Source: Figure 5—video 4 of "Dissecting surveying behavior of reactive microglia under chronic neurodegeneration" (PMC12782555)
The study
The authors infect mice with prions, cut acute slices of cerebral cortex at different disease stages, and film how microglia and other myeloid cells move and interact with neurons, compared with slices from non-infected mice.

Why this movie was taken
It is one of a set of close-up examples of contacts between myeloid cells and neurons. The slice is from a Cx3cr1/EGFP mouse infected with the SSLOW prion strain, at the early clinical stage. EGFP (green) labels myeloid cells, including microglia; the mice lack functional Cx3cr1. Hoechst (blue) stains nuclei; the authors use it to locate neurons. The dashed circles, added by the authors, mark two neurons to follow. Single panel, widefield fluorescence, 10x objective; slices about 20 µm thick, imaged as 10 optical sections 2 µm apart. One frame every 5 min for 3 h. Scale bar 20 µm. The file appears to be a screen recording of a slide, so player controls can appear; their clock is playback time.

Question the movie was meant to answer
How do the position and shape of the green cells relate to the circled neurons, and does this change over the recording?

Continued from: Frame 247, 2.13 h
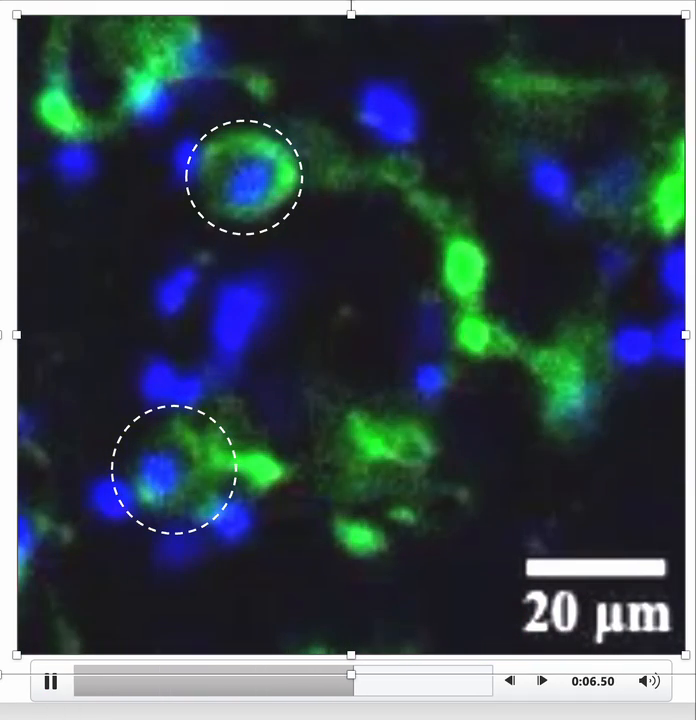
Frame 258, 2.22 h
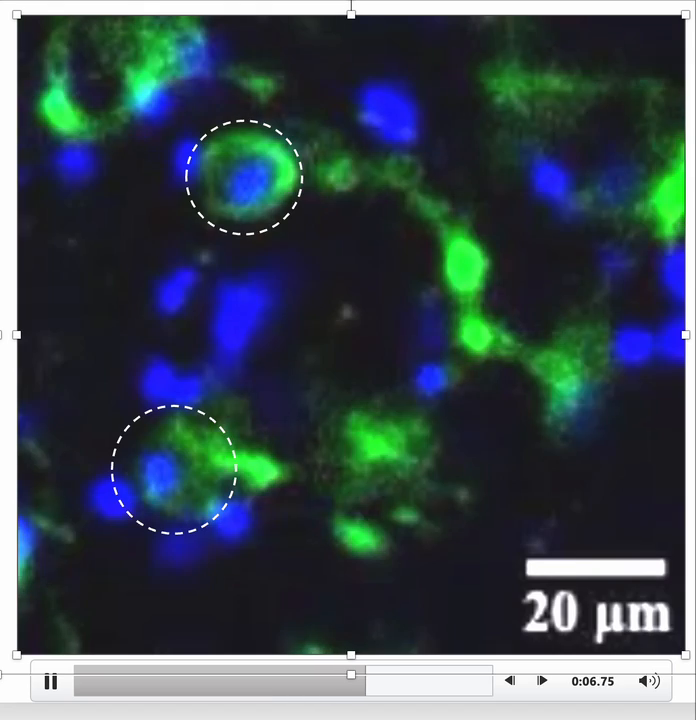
The envelope around the upper neuron is being maintained, while the likely supply route to it changes. Within what appears to be a single 5-minute step, its EGFP ring keeps its size and the nucleus stays intact inside. In the dim arm beside the ring, an EGFP-rich bead about 4 µm across appears, 5–6 µm from the envelope. It may be a swelling of cytoplasm moving along an arm from the elongated pair, but the arm looks patchy rather than evenly filled, so separate processes or a rise into focus would also fit. The pair itself barely changes, so no large transfer from it is evident.

Near the lower neuron, the spread-out neighbour of the abutting cell loses its hollow, looped side and gathers EGFP into one central body with a dim fringe, probably by folding a lamella back. The abutting cell holds its place, its EGFP band still without a ring. The small spot on the far side of the nucleus, present for about 40 minutes, dims in this one step; a process tip may have let go, or a small depth shift may have hidden it. The gathered mass dims further and its bridge to the pair weakens.

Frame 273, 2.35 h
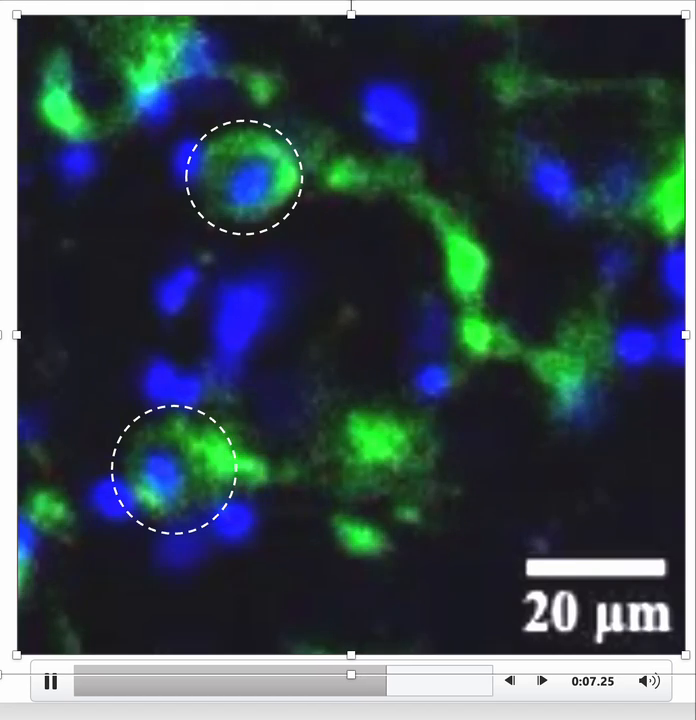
Myeloid wrapping now appears to be starting at the lower neuron. Over what appear to be two 5-minute steps, the abutting cell flows into its earlier lamella: its brightest EGFP shifts about 6 µm, from outside the circle to just inside, leaving a thin tail toward its neighbour. This fits a protrusion anchoring first, then actomyosin contraction bringing up the soma. In the first step the EGFP spot on the far side of the nucleus also returns at its old place, now drawn out to about 4 µm, and persists, with dim EGFP between it and the soma. Because that spot recurred there well before the soma arrived, it is not clear evidence of a lamella newly reaching around the neuron; it could be an earlier process tip, another cell's process or fixed debris. The cover is uneven and not a closed ring.

At the upper neuron, the envelope keeps its size but dims slightly, and the nucleus stays intact. The arm beside it fills in as the pair's upper lobe tapers into it, strengthening the case that bead and arm belong to that cell. The last few micrometres to the ring remain faint, so supply is still unproven.

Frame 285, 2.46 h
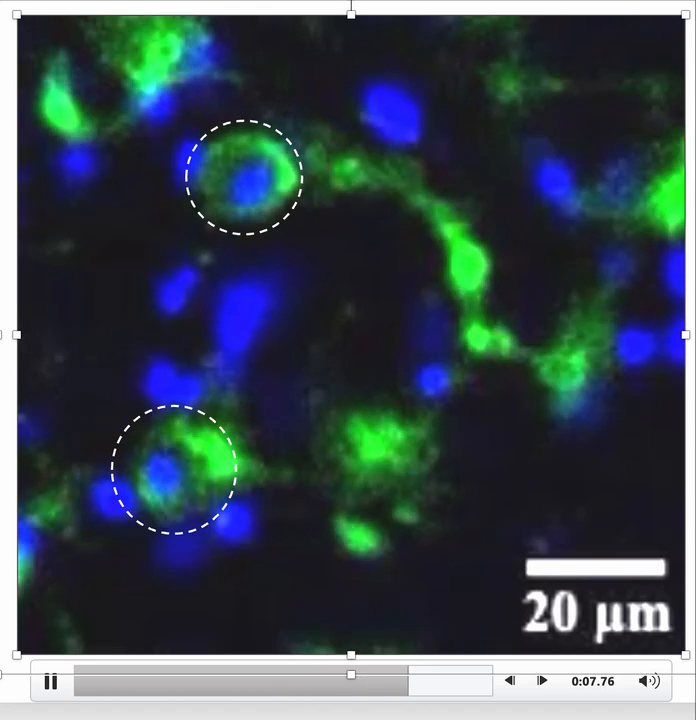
The myeloid cell at the lower neuron is moving from arrival to spreading. Over what appear to be two 5-minute steps, its tail toward its neighbour shrinks to a faint thread while its bright EGFP stays just inside the circle, as if the rear has been drawn into a now-anchored soma. The bright patch on the far side of the nucleus fades, but dim, patchy EGFP now traces most of the nuclear outline. Cytoplasm may be redistributing into a thin sheet, so partial wrapping is more convincing, though it remains thick only on one side.

The upper neuron's envelope keeps its size, with the nucleus intact, but its thin side strengthens: in the first step EGFP there rises by about a third, broadening into a soft band that fills much of the former gap. The compact EGFP body just above disappears in that same step. It may have drained into the wrap or simply left focus; the coincidence alone cannot decide. In the arm, the bead softens and a pale, rounded swelling forms, then flattens as EGFP pushes from the pair's upper lobe into its neck. Another small bead appears beside the lower lobe, on the bridge to the mass. Cytoplasm is probably moving in pulses both ways, but the arm's link to the ring stays faint.

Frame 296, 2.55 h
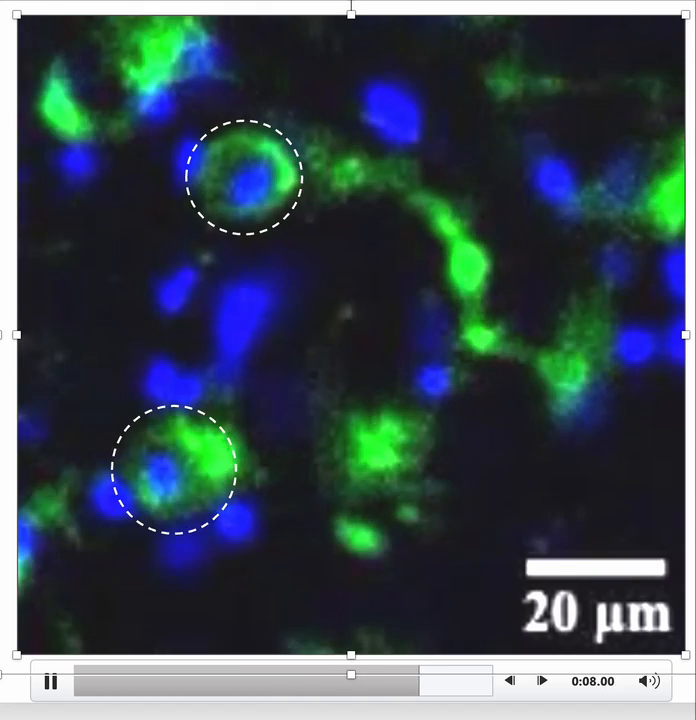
The myeloid cell at the lower neuron is completing its arrival. Within what appears to be a single 5-minute step, the faint tail toward its neighbour disappears and the bright EGFP inside the circle broadens, as expected if the rear was reeled into an anchored soma, though a thread that fine could also drop below detection. Its thick cover remains one-sided, with dim, patchy EGFP around the rest of the nucleus, so wrapping is still partial. The former neighbour gathers its EGFP into a blockier central body, perhaps by contraction.

The upper neuron's envelope keeps its size and the nucleus stays intact. In the elongated pair, the small bead beside the lower lobe vanishes, leaving a tapered lobe and thin bridge, while EGFP fills an elongated swelling in the upper lobe's neck. This fits cytoplasm moving in pulses, with the latest one heading toward the arm. Beyond the swelling, however, the arm dims and narrows, and its last stretch to the ring stays faint, so delivery to the wrap is still not shown.

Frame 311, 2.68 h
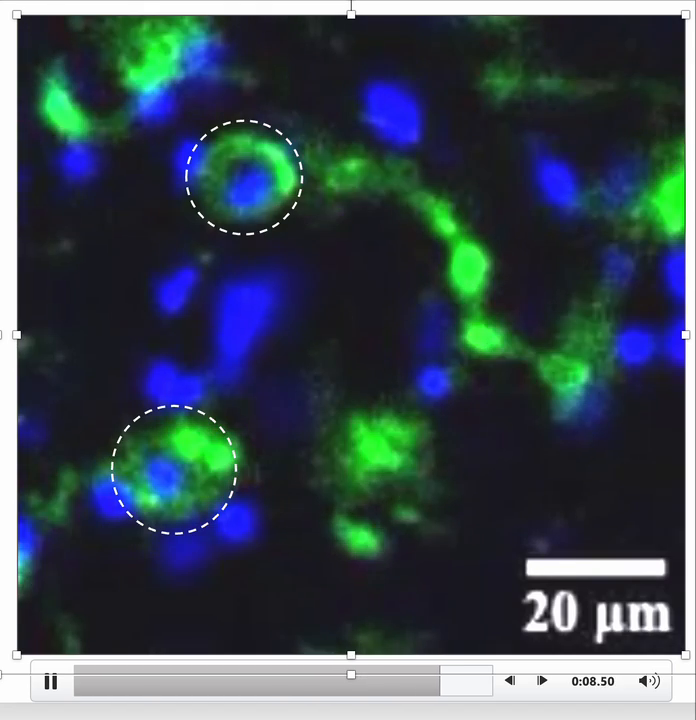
The myeloid cell at the lower neuron is reshaping from an anchored mass into a thick arc with a thinner skirt. Over what appear to be two 5-minute steps, its bright EGFP spreads about 3 µm along the circle's edge into a two-lobed band roughly 10 µm long, while dimmer EGFP fills in more evenly and now surrounds almost the whole nuclear outline. This fits cytoplasm flowing into a lamella spreading over the soma. Speckled EGFP occupies the space between band and nucleus, so the sheet may lie partly above or below the soma; the same is probably true at the upper neuron, where dim EGFP has filled the former gap on the late-covered side. At the lower neuron there is encirclement but not a crisp ring. The nucleus stays intact.

The upper neuron's envelope keeps its size around an intact nucleus. In the elongated pair, the neck swelling shrinks as the lower lobe enlarges toward the bridge, and the bead in the arm becomes more diffuse. The last pulse therefore probably ran back rather than onward, weakening the case for steady supply to the wrap. The lower cell's former neighbour spreads again into a ragged fringe.

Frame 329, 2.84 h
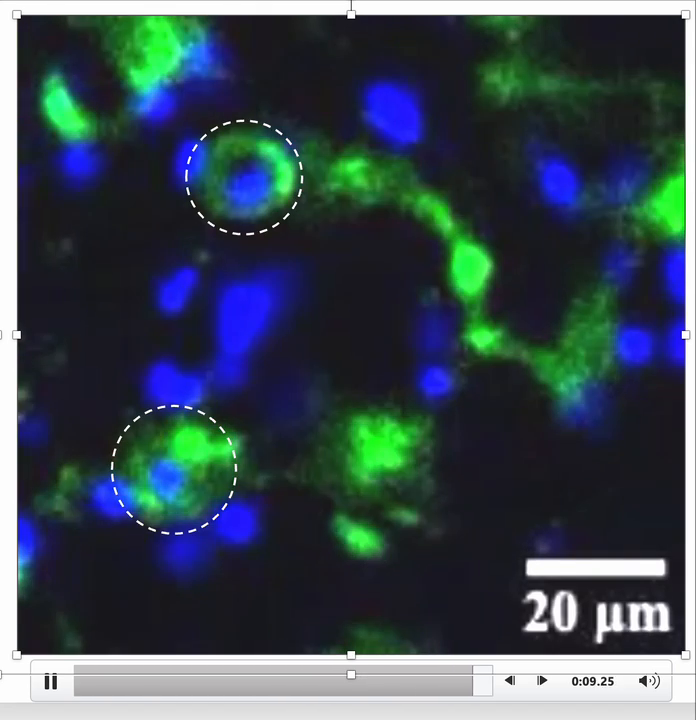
The myeloid cell at the lower neuron keeps remodelling its contact while its thin sheet completes the circuit. Over what appear to be three 5-minute steps, its two-lobed band rounds into a compact body about 5 µm across, leaving a dimmer, tapered extension along the circle's edge. The cortex there probably contracted locally. Around the rest of the nucleus EGFP strengthens rather than thins, and it now surrounds the nucleus on every side in this plane, so the sheet stayed attached and probably spread. The cover remains very uneven, and closure in depth is unknown. Faint EGFP again hints at a thread toward its former neighbour, making complete withdrawal of the tail less certain.

The upper neuron's envelope keeps its size around an intact nucleus, though its thickest side becomes less even.

In the elongated pair, the lower lobe shrinks while the arm beyond the upper lobe first bulges, then fills into a more continuous strand. This suggests cytoplasm flowing toward the wrap again, but the last gap stays faint. At the bridge's other end, the gathered mass flattens within one step into a dim sheet about 15 µm long, probably a lamella spreading between uncircled nuclei.

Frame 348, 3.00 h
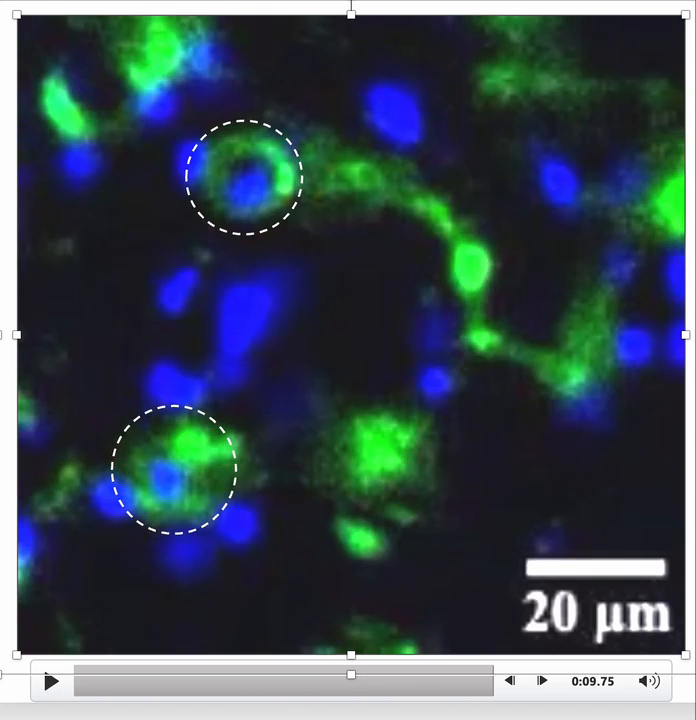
The recording ends with both neurons encircled by EGFP in this plane, the upper within a rounded ring and the lower beneath a lopsided cover. Over what appears to be a single 5-minute step, the upper neuron's ring keeps its size around an intact nucleus, though its bright side shrinks toward a spot, so the wrap is held while its contents shift. By step count, the ring took about 50 minutes to form and has lasted roughly 1.5 h. In mouse brain, microglia can clear a whole cell in 25 minutes to 2 h (PMC11601909), so an unshrunken ring at this age favours stable envelopment without excluding slow engulfment.

In the elongated pair, the upper lobe rounds up as the arm's bead disperses into a more even strand closer to the ring. Cytoplasm probably flowed along it, but continuity with the wrap remains unproven. The spread mass gathers EGFP at its corner by the bridge, suggesting local contraction.

At the lower neuron, the compact body stays anchored on one side and dimmer EGFP evens out beneath the nucleus, completing a thick-and-thin cover, while the faint thread toward its former neighbour is lost again. Whether that cover closes above and below the soma cannot be told.

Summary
In this prion-infected cortex, reactive myeloid cells, probably mostly microglia, use motile processes and whole-cell movement to contact neurons. Times are frame labels; the player bar puts biological time up to about 0.4 h earlier at first (0.86 h is nearer 0.5 h) and converging by the end. At 0.00 h neither circled neuron was wrapped, though a myeloid cell abutted the lower one. Around 0.64–0.86 h several cells stretched, probably crawled, and gathered beside stationary neighbours. Another cell slid its soma about 18 µm along its own process in roughly an hour (1.05–1.87 h). A strip of EGFP touched the upper neuron at 1.05 h, lengthened into a cup by 1.35–1.51 h and formed a nearly closed ring by 1.71 h. The ring then lasted to 3.00 h, its late-covered side thickening. At the lower neuron, the abutting cell sent EGFP inward first, its soma followed by 2.35 h, and dimmer EGFP surrounded the nucleus by 2.68–2.84 h. Actin-driven spreading and actomyosin contraction probably power these changes, but neither was labelled. Both nuclei remained intact, so no engulfment was seen.

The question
The movie answers partly. The relationship clearly changes. The upper neuron goes from no obvious EGFP-positive neighbour (0.00 h), to one-sided contact (1.05–1.18 h), to a cup (1.35–1.51 h), to a ring (1.71–3.00 h). The lower neuron goes from an abutting cell (0.00–1.71 h) to a cell body inside the circle (2.35 h), then to EGFP on all sides, thick on one and thin elsewhere (2.84–3.00 h). Gradual lengthening of the arc favours true wrapping: EGFP in the upper circle rose several-fold above background between 1.05 and 1.71 h while the field's EGFP stayed flat, and nuclei without a myeloid neighbour gained none. Some early EGFP may still have entered focus. Hoechst brightened throughout, as it does in the non-infected film, so that rise is not in itself a sign of disease or refocusing. Unlabelled neuronal membrane and limited depth resolution leave contact and full closure unproven.

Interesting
1. Wrapping may take two routes: a thin process, of uncertain parent cell, encircled the upper neuron, whereas a soma moved onto the lower one and then spread around it. These could be distinct behaviours or stages of one. Moderately sure they differ; two neurons are too few to generalise. Test: confocal imaging with labelled neuronal membrane, tracking many contacts and inhibiting Arp2/3 or myosin II.

2. The elongated pair fills an arm toward the upper ring while a bridge joins it to the spread mass (2.35–3.00 h). EGFP shifts suggest cytoplasm moving in pulses, perhaps supplying the wrap or linking cells. Low confidence, because the last gap stays faint. Test: photoactivate GFP in one lobe and follow its spread; use multicolour labelling to separate cells.

3. The upper ring lasted about 1.5 h without shrinking, with the nucleus intact. In fixed SSLOW cortex most contacted neurons are only partly encircled, under 1% completely, and enveloped neurons mostly lack apoptotic markers (PMC11601909), so a ring in one plane may still be open in depth. This could be protective cover, stalled engulfment or slow sampling. Fairly sure of persistence, unsure of purpose. Test: image longer with neuronal calcium, phosphatidylserine and lysosome reporters.

